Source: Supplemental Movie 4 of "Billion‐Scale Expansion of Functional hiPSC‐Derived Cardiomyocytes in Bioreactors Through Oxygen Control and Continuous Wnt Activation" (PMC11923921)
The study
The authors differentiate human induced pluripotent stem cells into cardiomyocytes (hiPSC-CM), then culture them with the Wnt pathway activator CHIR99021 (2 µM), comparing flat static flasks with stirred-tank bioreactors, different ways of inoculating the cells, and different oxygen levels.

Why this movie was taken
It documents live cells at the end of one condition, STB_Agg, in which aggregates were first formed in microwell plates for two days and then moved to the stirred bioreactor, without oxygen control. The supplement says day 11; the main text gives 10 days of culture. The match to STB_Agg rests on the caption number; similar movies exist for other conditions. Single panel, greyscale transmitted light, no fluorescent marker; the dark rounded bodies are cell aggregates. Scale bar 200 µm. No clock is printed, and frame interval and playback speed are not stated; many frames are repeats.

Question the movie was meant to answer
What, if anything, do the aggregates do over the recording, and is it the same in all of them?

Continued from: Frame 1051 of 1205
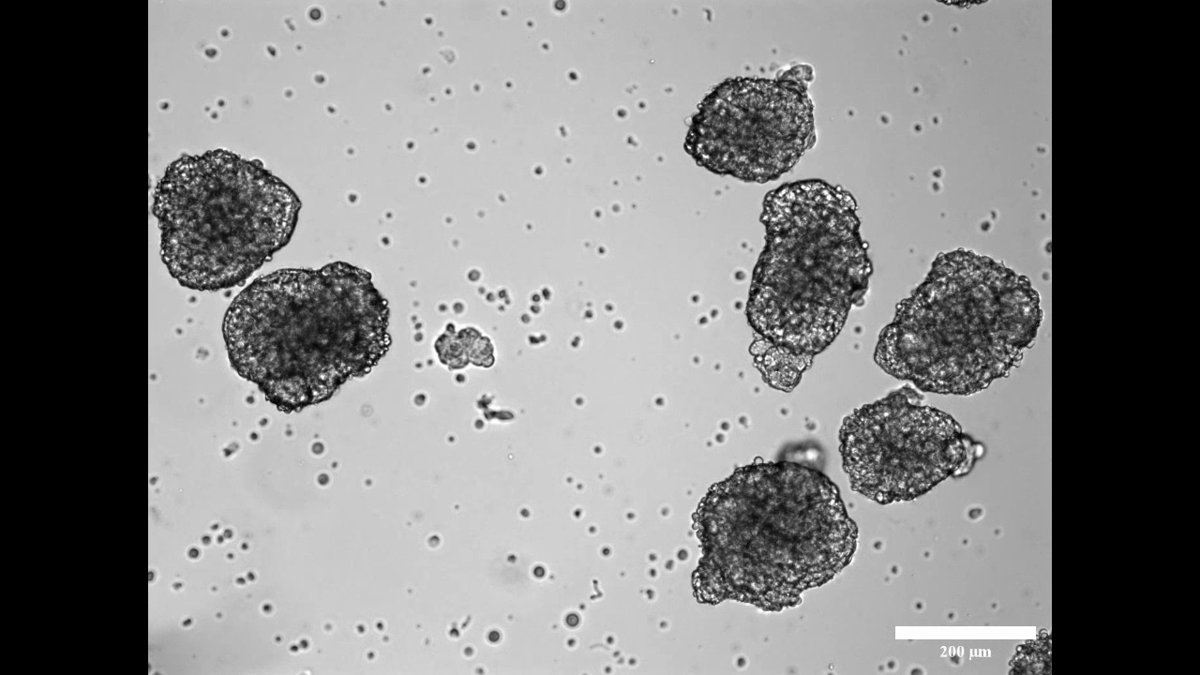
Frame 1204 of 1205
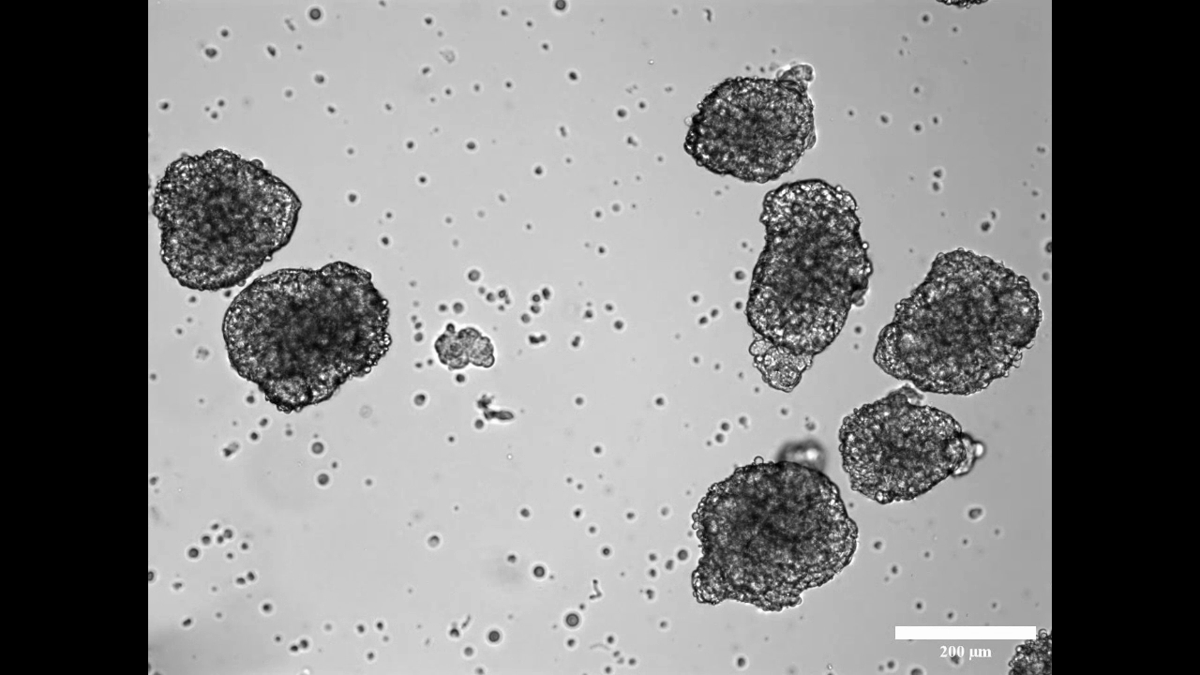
The recording ends with the elongated and broad aggregates beating and the slower ones at rest. The smaller and edge aggregates recoil by about frame 1085. The elongated one contracts from about 1078 to 1147, its sixth beat. The broad one pulls from about 1156 and is still partly shortened at the last frame, so its outer margin lies farther in because it is contracted. The smaller neighbour is only nudged this time, so the pair are not tightly coupled.

After the CHIR99021 culture, most of these aggregates still fire, release calcium and shorten repeatedly, each at its own pace. The aggregate beyond the elongated one's lobe-free end has not moved beyond about 0.1 µm in step with any beat. It may hold few working cardiomyocytes, or cells that fire too rarely or too weakly. Calcium or voltage imaging with pacing could separate these, and a comparison without CHIR99021 would be needed to judge what the drug changed.

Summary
Human stem cell-derived cardiomyocytes adhere into aggregates that, in such tissue generally, beat as units: spontaneous depolarisation triggers calcium release, sarcomeres shorten, and gap junctions spread excitation. In other work GSK3 inhibition by CHIR99021 drives division and represses sarcomere build-up while leaving monolayer cells functional (PMC11784517), so retained beating in aggregates was worth testing.

No clock is given, so times are frame numbers, good to a few frames. Seven bodies, one of them cut off by the field's edge, contract and recoil repeatedly. Peak displacement in the six whole ones is about 1.5 to 3.5 µm, small against bodies of 150 µm or more and easy to miss by eye. The broad, clump-side and edge aggregates are already relaxing when the movie starts. Pulls are faster than releases, and one beat lasts about 60 to 100 frames. Most loose cells stay put, so flow or stage movement does not explain the beats.

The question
Most aggregates beat, but not at the same rate and not together. Starts recur about every 193 frames in the elongated aggregate, 197 in the broad one, 390 to 430 in the large one, 420 to 510 in the edge one, 490 in the clump-side one and 570 in its partner; the last two intervals were each measured only once. The smaller aggregate is irregular, at 200 to 320 frames. Even the elongated and broad ones, with similar intervals, keep changing their offset. The aggregate beyond the elongated one's lobe-free end and the small pale clump show no beat by the same measure. Independent pacing fits aggregates without a shared electrical link. No aggregate visibly fuses or remodels. The movie shows that contractility survives this culture; without a matched control it cannot show what CHIR99021 changed.

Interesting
1. One whole aggregate stays silent among beating neighbours. That it does not move beyond about 0.1 µm in step with beats is firm; the reason is unknown. It may contain few cardiomyocytes, fire more rarely than the recording lasts, or be too weakly coupled. Calcium imaging with electrical pacing, then cardiac troponin T staining of the same aggregate, would separate these.

2. The smaller and broad aggregates nearly touch, and three of the smaller one's five beats start within about ten frames of the broad one's. The other two do not, and three broad beats evoke only a nudge. Intermittent coupling is possible, and so is chance. Long recordings, then moving the two apart, would test it. The smaller one's beat is largely a displacement of the whole body with some deformation, so it probably rocks as it pulls. It also ends about 3 to 4 µm from where it began, shifting partly in steps left after beats.

3. Pale lobes of rounded cells adhere to some aggregates, most clearly the elongated one, whose lobe is tugged by less than a micrometre at each beat. The lobe is therefore mechanically attached, but whether its cells contract is unknown. Troponin and stromal markers with a death dye would identify them, and would also help explain the loose round cells, which may be shed, dying or never incorporated.

